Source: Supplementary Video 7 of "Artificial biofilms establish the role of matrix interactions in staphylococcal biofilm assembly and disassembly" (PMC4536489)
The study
The authors ask how physical interactions between bacterial cells and the surrounding matrix polymers contribute to the structure and mechanics of Staphylococcus epidermidis biofilms, using natural biofilms and artificial mixtures of cells and polymer, and varying the pH.

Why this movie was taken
It shows a natural biofilm of S. epidermidis RP62A, grown for 18 hours at 37 °C in a chambered coverglass, after its medium was replaced to bring the pH to 7.3. A separate movie shows the untreated biofilm at pH 5.0. Imaging was about 3 to 4 hours after the change (methods and caption differ). Green is Syto9, a nucleic acid dye marking the bacteria; the matrix is not labelled. Single panel, one confocal plane, 100x objective, field about 31 x 31 µm. The methods give time series of 150 images at 15 per second (about 10 s); the file has repeated frames and no printed clock, so its playback timing is unsure. Scale bar 5 µm.

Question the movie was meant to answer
How much, if at all, do the individual cells move during the recording, and is this the same across the field?

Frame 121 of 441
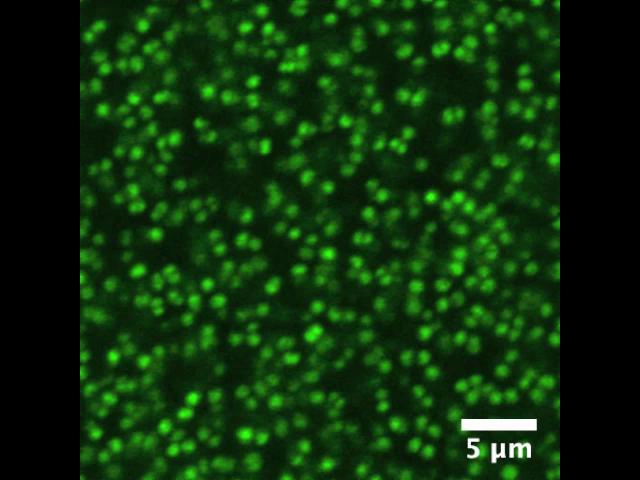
This is a staphylococcal biofilm: round, non-motile *S. epidermidis* cells held in a hydrated polymer network they secrete themselves. In RP62A, that network is known from other work to be built largely on PIA, a partly deacetylated, positively charged poly-N-acetylglucosamine, along with proteins and extracellular DNA [PMC4322838]. PIA's free amines carry more positive charge in acid, so raising the pH from 5.0 to 7.3 should change how the polymer binds itself and the negatively charged cells. Whether that tightens or loosens the network is what the movie probes, with the cells acting as tracers. Without flagella, they move only by thermal agitation, flow or matrix relaxation. In the same study's movie of planktonic cells, unbound cocci typically move about 0.45 µm in half a second and 0.6 µm in one second, whereas a bound one should only jiggle in place.

Syto9 shows a dense population of cocci just under 1 µm across, many still paired or in small clusters, as expected when daughters stay attached after division. Dark gaps of one to several cell widths separate many of them, presumably filled by unlabelled matrix and fluid, so the cells are not close-packed. Dimmer, blurred cells probably lie above or below the confocal plane. One frame cannot show whether the cells are bound or free.

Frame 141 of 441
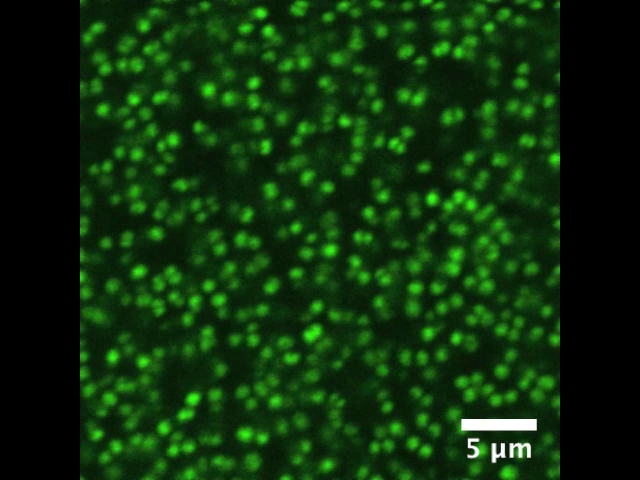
The cocci are agitating thermally but unequally, so at pH 7.3 the matrix confines some cells more tightly than others. About half of the cells that stay in view, and the bright doublet below the centre, hold their positions to within about 0.1 µm. The largest movers sit together just left of centre, where several neighbouring cells shift about 0.4–0.5 µm the same way while keeping their order. Right of centre, three or four neighbours shift 0.2–0.4 µm together in another direction, and a cell at the left edge moves about 0.6 µm. These differing directions argue against stage drift or bulk flow, and suggest that soft patches of matrix carry a few cells each. A bright cell near the centre wavers in place, and a few cells elsewhere appear or dim, probably by moving through the confocal plane.

The 150 images fill the file from the first frame shown, so this interval is probably 0.6 s, when planktonic cells move about 0.5 µm. The most mobile cells therefore move about as far as free ones for the moment, while the rest are clearly restrained. This is too short to tell caging from slow diffusion.

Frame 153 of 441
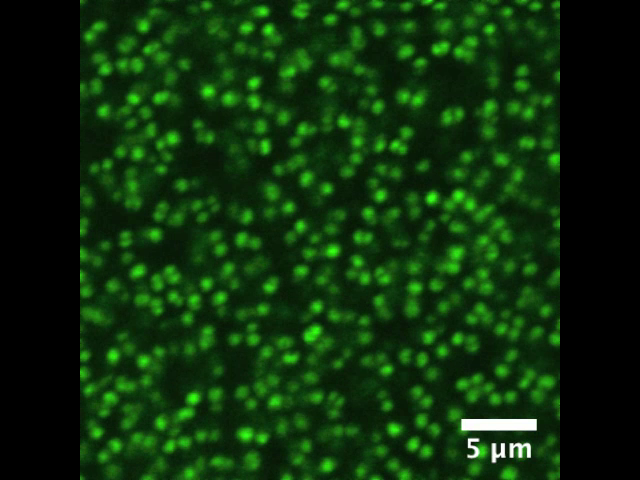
The cells keep fluctuating within a matrix that restrains them unevenly, and small groups now shift together while most cells stay among the same neighbours. Near the centre, about five neighbouring cells end up 0.15–0.35 µm to one side. In the lower left, an attached pair and a cell beside it shift about 0.4 µm together in a different direction, and a few cells near the left edge move 0.25–0.4 µm in yet another. Cells in each group probably share a compliant patch of polymer or the fluid around it. The bright doublet below the centre and several pairs and clusters in the right half hardly move, and about six in ten of the cells that can be followed stay within 0.1 µm.

A few cells dim or appear, probably by moving through the focal plane. Loose and tight patches lie on both sides of the field. The interval is probably 0.4 s, when planktonic cells move about 0.4 µm, so only the most mobile cells keep pace with free ones. Lasting escape from their surroundings is not yet evident.

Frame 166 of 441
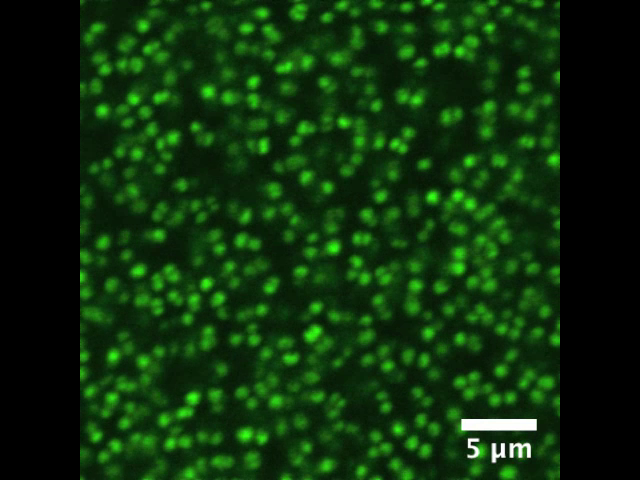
At pH 7.3 the biofilm still holds most cocci among the same neighbours while one patch of it sways. Right of centre, about seven neighbouring cells, including an upright doublet, all shift 0.15–0.4 µm the same way, though most cells at the same level nearer the centre stay put. Neighbours moving together like this probably ride one compliant piece of matrix, or are coupled through the fluid in it. One cell just left of centre behaves differently: it moves about half a micrometre over successive frames and dims, probably also sliding out of the focal plane. That is about what a planktonic cell covers in this interval, probably 0.4 s, though its dimming hides whether it has escaped.

In the upright doublet right of centre the lower cell brightens as the two shift, so the pair may also be tilting through the plane. On the left edge of the biofilm a cell brightens, and near the top a blurred clump resolves into distinct cells, suggesting movement in depth too. The bright doublet below the centre and a bright cell to the right remain almost fixed, so tight and loose sites still coexist.

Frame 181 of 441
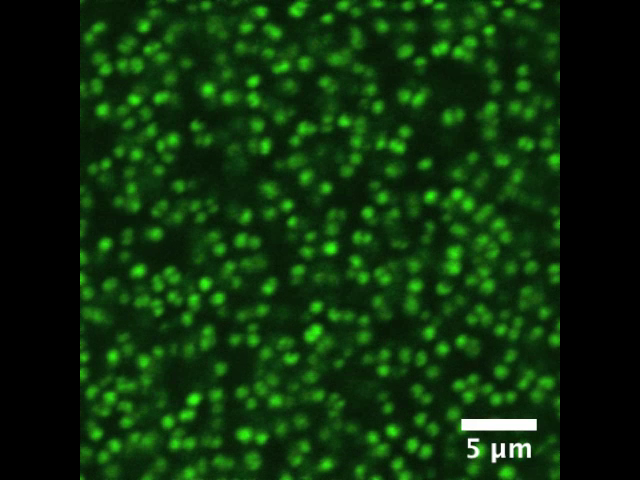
At pH 7.3 small groups of cocci shift together while cells nearby stay anchored, suggesting the matrix yields in patches. Several neighbours and pairs in the lower left end up about 0.2–0.4 µm to one side, while two or three cells near the bottom centre move a similar distance the opposite way; a bright pair between them barely changes. Flow or stage drift would carry all of these cells together, so each group probably rides its own soft polymer patch, or the cells couple through the fluid between them. An upright pair right of centre also shifts about 0.2–0.3 µm with both cells together, mostly late in the interval.

Movement in depth continues: a cell right of and below centre comes into focus midway and stays sharp, and two near the centre sharpen towards the end, while others fade. The bright doublet below the centre remains fixed. Most cells keep their neighbours, so the motion still looks hindered rather than free.

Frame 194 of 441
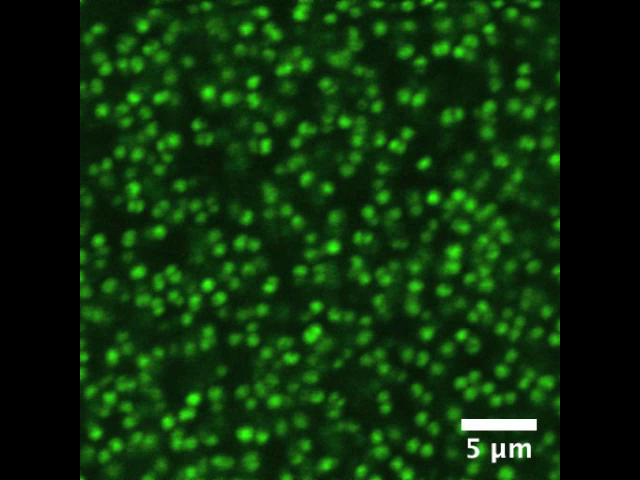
At pH 7.3 the matrix still anchors some cocci while letting others leave their positions. The clearest mover is a bright cell near the left edge of the field, which drifts about 0.4–0.5 µm outward, mostly in the second half of the interval. Its neighbouring pair shifts slightly the opposite way, so the gap between them widens by roughly half a micrometre. Shared flow would not do this, so local thermal motion in weak mesh is more likely. A cell left of centre moves differently, shifting about 0.3 µm early and then wavering around its new position, as a coccus in a roomy cage might.

Exchange in depth also continues: a bright cell near the bottom and one in the lower left fade, while a smeared group near the centre resolves into separate cells, probably by crossing the focal plane. The doublet below the centre stays fixed. Most cells keep their neighbours, so hindered motion remains the best reading, though cells lost from the plane cannot be followed.

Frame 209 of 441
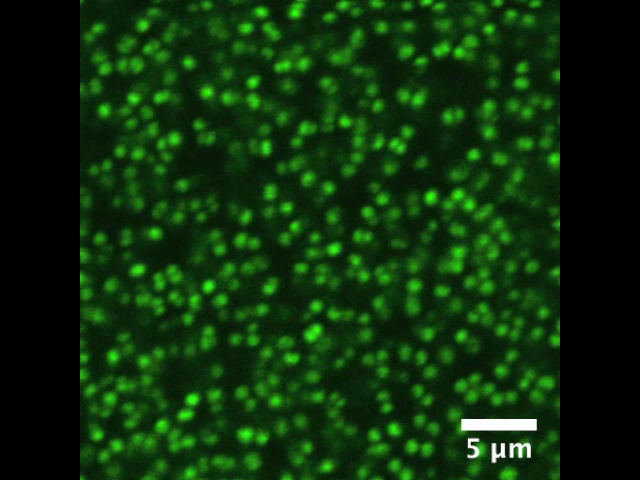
At pH 7.3 the clearest mobility over this interval is in depth: cocci at scattered sites enter and leave the optical section. A bright cell at the upper right fades, while another a few micrometres beyond it brightens late. One in the left half disappears beside a partner that also dims, and new cells sharpen near the upper left and toward the bottom. Gains and losses occur together, so bleaching or focus drift cannot easily explain them. Half a micrometre of axial movement may be enough to dim a cell, so these events need not mean escape from the matrix.

In the lower left, a coccus at the end of a short row moves about 0.4 µm away from its two nearly stationary neighbours, suggesting a weak local link. The doublet below the centre has now stayed put for probably 2.7 s, when a planktonic cell would be expected to wander about 1 µm. It is therefore probably bound or tightly caged.

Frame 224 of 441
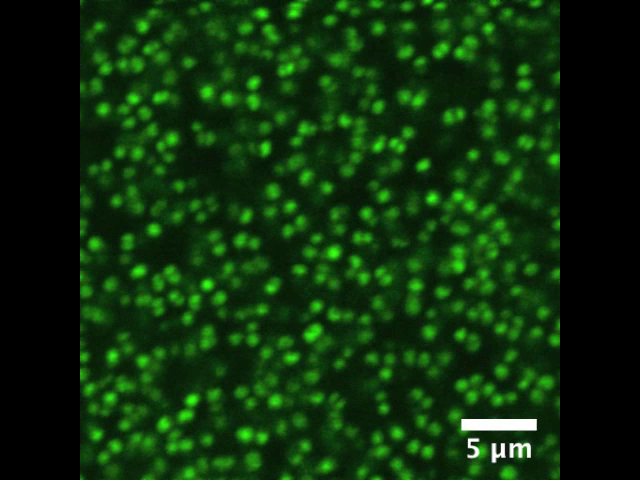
At pH 7.3, cocci still move in small groups within a restraining matrix. Left of centre, two neighbouring cells, probably an undivided or recently divided pair, creep about 0.4–0.5 µm together, mostly in the second half of the interval, without separating. Below and right of the centre, eight or so cells spread over several micrometres end up about 0.2–0.5 µm to the same side, while the fixed doublet nearby stays put and one neighbour moves slightly the other way, again fitting a locally compliant patch rather than flow. A cell at the left edge also shifts about 0.4–0.5 µm, mainly late.

The bright cell near the centre instead moves slightly one way, reverses and settles about 0.2–0.3 µm from its starting point, as expected in a cage. Above and right of centre, a dim coccus sharpens midway and remains bright, while one in the upper left fades, so cells still move in depth. Most neighbourhoods persist: these cells explore their surroundings, but sustained escape is not evident.

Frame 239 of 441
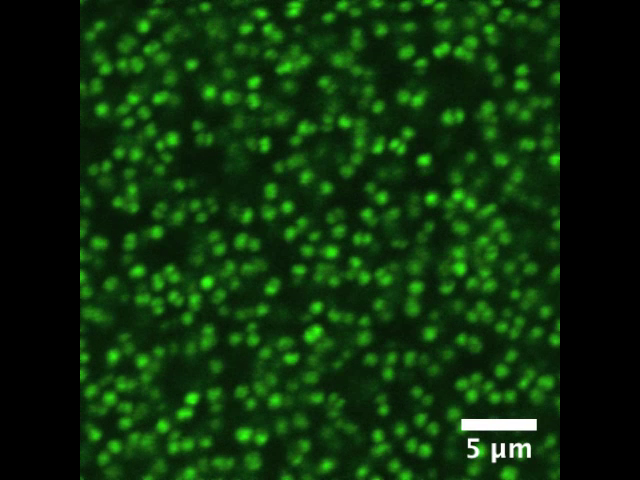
At pH 7.3 the biofilm keeps its overall arrangement while individual cocci go on exploring the space their surroundings allow. A bright cell above and right of centre barely moves through the first half, then shifts about 0.3–0.4 µm late and looks rounder, so it may also have turned or tilted. Lower down, another coccus wavers but ends about 0.4 µm from its start. An upright pair near the upper right moves about 0.2 µm sideways as a unit, keeping its spacing.

Near the bottom, right of centre, one coccus moves about 0.3 µm opposite to two close neighbours, so weak local coupling explains this better than flow. A few cells dim, including one in the upper right, while one in the upper left brightens, so exchange in depth continues.

The doublet below the centre stays within about 0.1 µm. Since the first note, probably 3.7 s, a planktonic cell would be expected to wander more than 1 µm, so strong anchoring remains likely there.

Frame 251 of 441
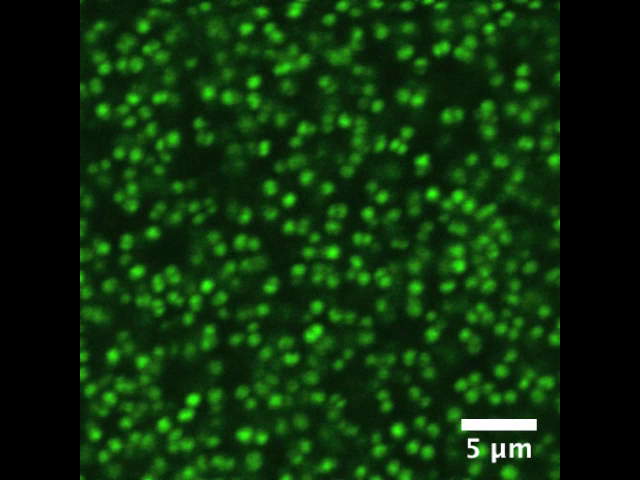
At pH 7.3 some cocci can rotate within their sites without leaving them, so the matrix restrains position more than orientation in places. Just left of centre, a slanting pair swings gradually to lie nearly horizontal while its cells keep about the same spacing. The two are probably still attached, and are turning within a slack patch rather than being bound on several sides. Just above them, a single coccus moves about 0.4–0.5 µm, mostly early and then with some backtracking. To their right, a blurred group sharpens into a doublet with a coccus beneath it. The coccus slides about 0.5 µm under the doublet but stays roughly 1 µm from it, while the doublet levels out in the same sense, so these cells seem to turn together as an attached cluster.

The bright cell above and right of centre now shows a dim partner late on, which supports the earlier suggestion that it was tilting. Another coccus near the bottom brightens midway, while one at the upper left fades, so axial exchange persists. The doublet below the centre remains fixed, and most neighbourhoods survive.

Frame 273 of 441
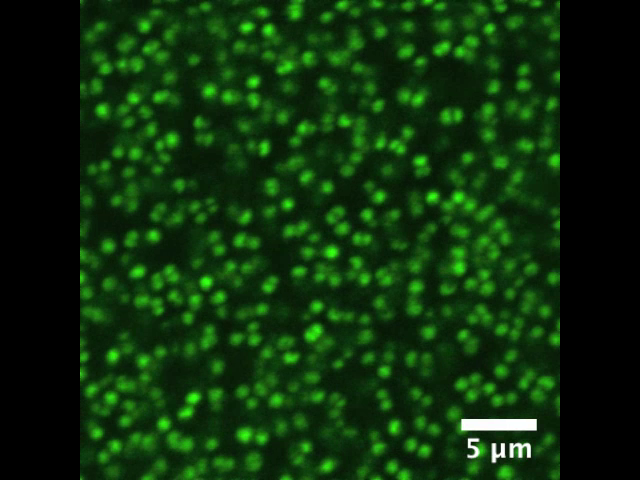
At pH 7.3 a small group of cocci keeps turning as one body inside a slack patch of matrix, and its turn now reverses. Near the centre, the coccus under the doublet moves about 0.6 µm back around its side, keeping close to 1 µm from it. The doublet tilts from nearly horizontal by about 40° in the same sense, mostly in the second half. A constant spacing during a shared rotation points to cells still attached, or bound by the same polymer, more than to coupling through fluid.

The bright cell above and right of centre shows its partner, loses it midway and regains it below, as expected if an attached pair is rocking through the plane. Near the left edge, two neighbours shift about 0.3 µm together, mainly late. A coccus at the upper right and one below and right of centre sharpen, while others fade.

The doublet below the centre stays fixed, so tight anchoring persists beside sites that permit rotation. Most neighbourhoods survive.

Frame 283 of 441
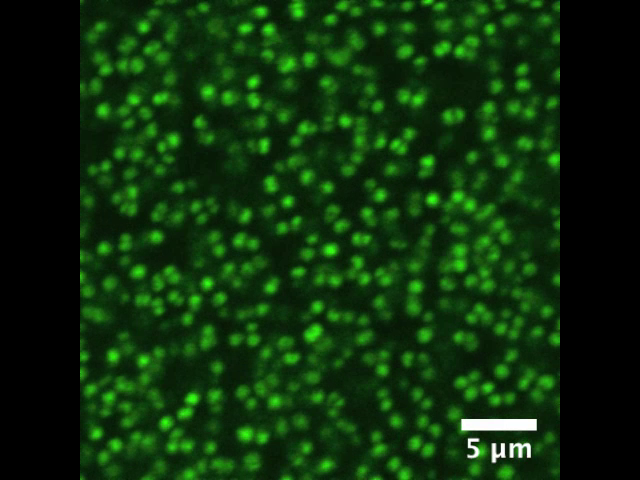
At pH 7.3 attached cells shift as whole units where the matrix gives way, and brief displacements reach what free diffusion would allow. Just left of centre, a pair moves about 0.5 µm sideways, mostly in one step in the first half, and its cells stay together. This interval is probably 0.33 s, when planktonic cells move a little under 0.4 µm, so that pair is hardly held for the moment. The rocking pair above and right of centre shifts 0.4–0.5 µm the opposite way, so flow cannot explain both.

Near the left edge, two neighbours move 0.3–0.5 µm away from a third, which shifts slightly the other way. The small group near the centre keeps turning: its doublet tilts a further 20° or so and dims a little, while the coccus beside it stays about 1 µm away. Doublet and coccus have now turned together through well over 40°, which strengthens the case for a rigid attached cluster. The doublet below the centre stays anchored.

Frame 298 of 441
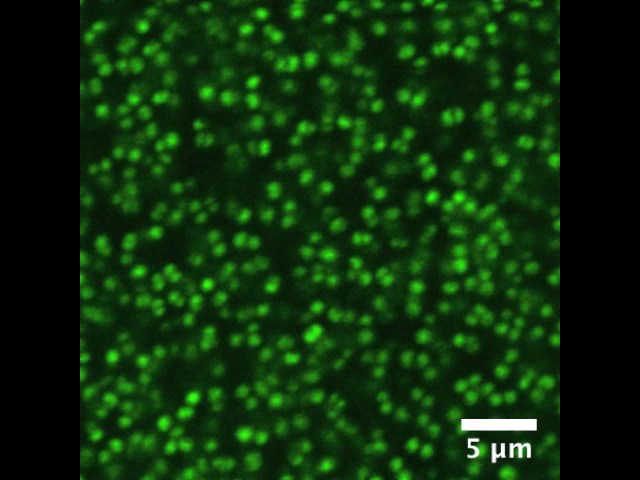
At pH 7.3, attached cocci keep turning within their sites, in depth as well as within the focal plane. Just left of centre, the right-hand cell of a slanting pair dims to a faint glow by mid-interval. The cell that stays in focus moves about 0.6 µm up against the coccus above, which comes about 0.3 µm to meet it, so the gap between them nearly halves. The pair has probably tilted partly end-on, although its fading cell could also have sunk away. Above and right of centre, the rocking pair's lower partner brightens by mid-interval until both cells are equally clear, supporting an attached unit rolling through the plane.

In the group near the centre, the doublet fades while its companion coccus briefly opens into two touching lobes. A four-cell packet, as staphylococci form by dividing in alternating planes, would look like this if it tilted, though separate movements are not excluded. A pair left of centre creeps about 0.4 µm, and one bright cell at the upper right fades. The doublet below the centre stays fixed and most neighbourhoods survive, so restraint remains local and uneven.

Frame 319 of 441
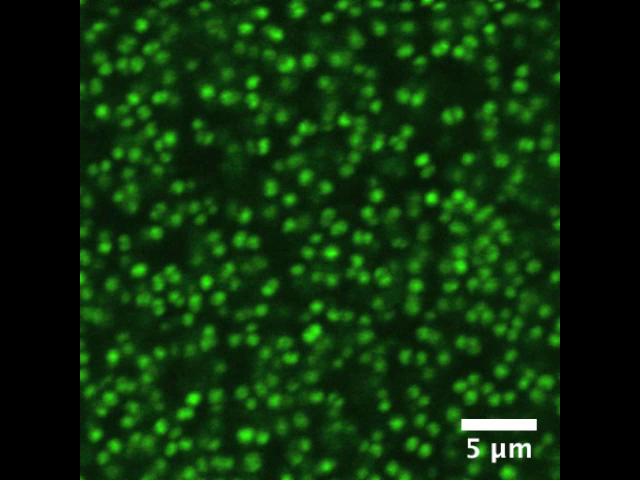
At pH 7.3 attached cocci keep rocking within slack sites, so the matrix still hinders their travel more than their rotation. Just left of centre, the lost cell of the slanting pair returns from mid-interval as a dim, blurred spot beside its companion, which supports reversible tilting over loss of that cell. The coccus above separates again, shifting about 0.4 µm away. Below and right of the centre, a round coccus opens late into two side-by-side cells, as expected if an end-on pair tips into the plane, though a neighbour rising into focus would look similar. The rocking pair above and right of centre reverses late: its upper cell brightens while the lower dims.

In the group near the centre the faded doublet sharpens again from mid-interval, another sign of reversible tilting. A coccus appears near the bottom, while one toward the left edge fades and shifts about 0.3 µm. The doublet below the centre has stayed put for probably 6.2 s, strengthening the case for firm local anchoring.

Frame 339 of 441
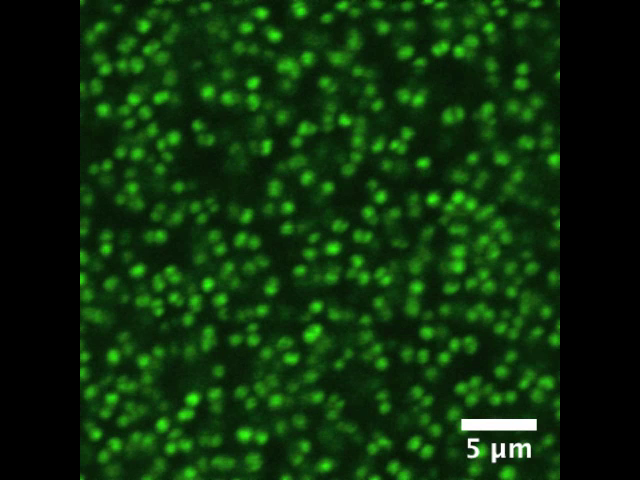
At pH 7.3 a coccus returns towards a position it had left, as expected for a cell in a roomy cage or tied to slack polymer. Just left of centre, the single cell above the slanting pair had moved about 0.4 µm away; it now moves back about 0.5 µm. A free cell could also reverse by chance, but this one stays among its old neighbours. The pair below shifts only about 0.2–0.3 µm, keeping its dim partner.

The rocking pair above and right of centre loses sight of its lower cell early and does not regain it, while the upper cell stays bright, consistent with further tilting. Nearer the centre, the doublet that had sharpened fades gradually beside a companion that remains, and another coccus near the bottom sharpens, so movement in depth continues. The doublet below the centre remains fixed after probably 6.8 s, when a planktonic cell would be expected to wander roughly 1.5 µm.

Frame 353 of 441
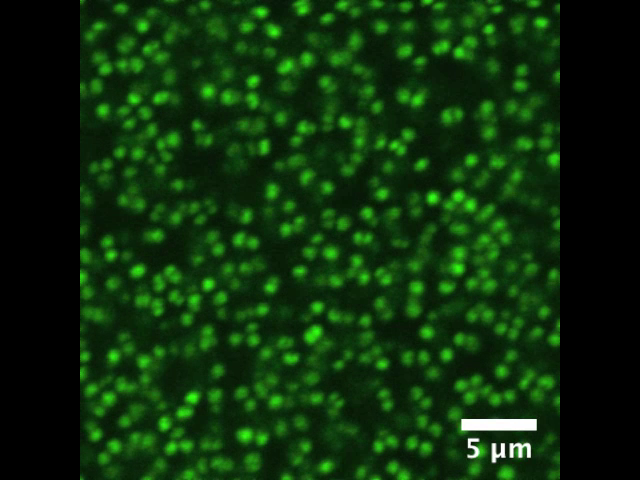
At pH 7.3 attached cocci keep turning through the focal plane within restraining sites, and one rotation suggested earlier now has better support. In the compact pair just left of centre, the dim partner becomes sharp in the second half, about 1 µm from its companion, which barely moves. This strengthens the case for reversible tilting of a still-attached pair, although a neighbour rising into focus could look much the same. The single coccus just above, which had returned towards its old position, fades gradually, so its cage evidently allows movement in depth too.

Close by, two cells sharpen from about mid-interval beside a doublet that shifts only about 0.2 µm; they probably entered the section together. Near the left edge, a pair moves about 0.4 µm as a unit, mostly late after some wavering. The doublet below the centre remains fixed, so firm anchoring persists among more mobile neighbours, with no clear escape.

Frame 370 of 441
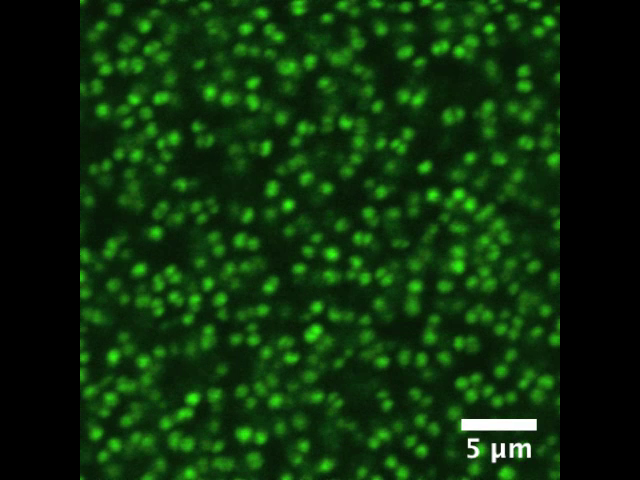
At pH 7.3 cocci keep moving through the focal plane and back while their surroundings hold them nearby. Just left of centre, the single coccus that had faded brightens again close to its old position, mostly at the end, so its earlier loss from view was probably a vertical excursion within a cage, not an escape. The compact pair beneath it dims late, leaving one faint cell, so it may have tilted or sunk. In the nearby group, the doublet fades progressively while its companion stays visible, as it would if the group tilted again, though the doublet may instead have sunk.

At the upper right a lone bright coccus gains a neighbour about 1 µm away, faint at first and as sharp as itself by the second half; an attached pair tipping into the plane or a cell rising from below would both fit. Near the bottom, two touching cells shift about 0.4 and 0.7 µm the same way, turning slightly as they go. That matches free motion over this interval, probably 0.5 s, so this pair is only loosely held for now. The doublet below the centre remains fixed, so anchored and mobile sites still coexist.

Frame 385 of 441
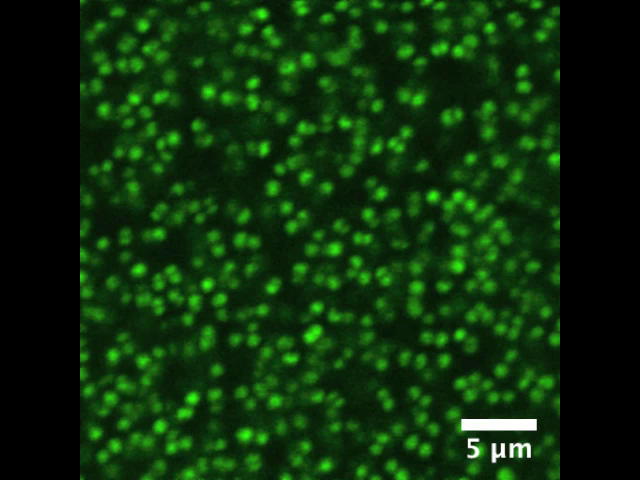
At pH 7.3 attached cocci keep rolling within their sites, so the matrix still limits travel more than rotation. Right of and below the centre, a round coccus opens into two side-by-side cells about 1 µm apart, faintly from mid-interval and clearly only at the end, around its old position. An end-on pair tipping into the plane best explains this, though a neighbour rising into focus would look similar. Near the centre, a dim coccus shifts about 0.3 µm and sharpens, and a second appears diagonally beside it early on. They stay together, probably rising as a unit.

The long-visible bright coccus above and right of centre dims towards the end, so it too can move in depth. Another bright cell near the centre shifts about 0.4 µm, and one in the lower left about 0.5 µm away from a nearly stationary neighbour.

The doublet below the centre remains fixed after probably 8.3 s, when a planktonic cell would be expected to wander nearly 2 µm. Restraint remains uneven but lasting.

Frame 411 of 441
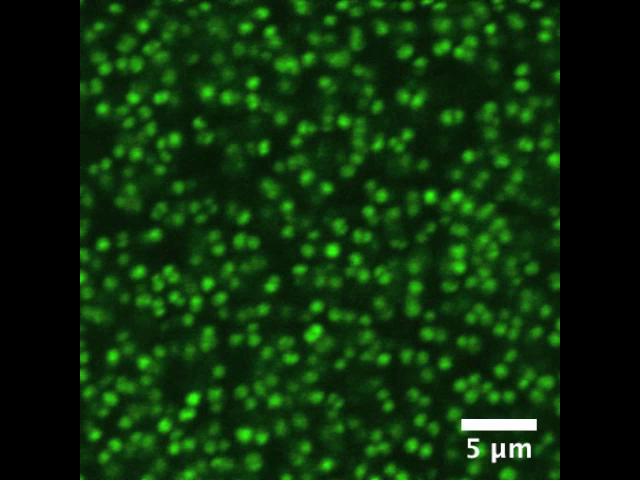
At pH 7.3 the cocci keep turning and shifting in place, and over an interval of probably 0.8 s, when planktonic cells move about half a micrometre, more than half of those that stay in view end within 0.1 µm of where they began. Near the bottom, a pair swings from steeply slanting to nearly level around its old site, as expected for attached cells in slack polymer. Right of and below the centre, a bright coccus drops about 0.5 µm, mostly late, to lie level with its steady neighbours. Beside it, the pair that had recently opened stays side by side until the right-hand cell dims at the end.

Just left of centre, the upper cell of a slanting pair dims by mid-interval and shifts, as a faint spot, into the space between its companion and the coccus above, while the companion moves about 0.4 µm. Tilting would explain this, though the two may simply have moved apart. A bright upright pair above them abruptly blurs and slants in the last images as it leaves the focal plane.

In the lower left, several cocci, including a pair, shift 0.2–0.35 µm the same way while a bright cell just above hardly moves, so the matrix again seems to yield in patches. The doublet below the centre is still fixed after probably 9 s, so firm anchoring persists.

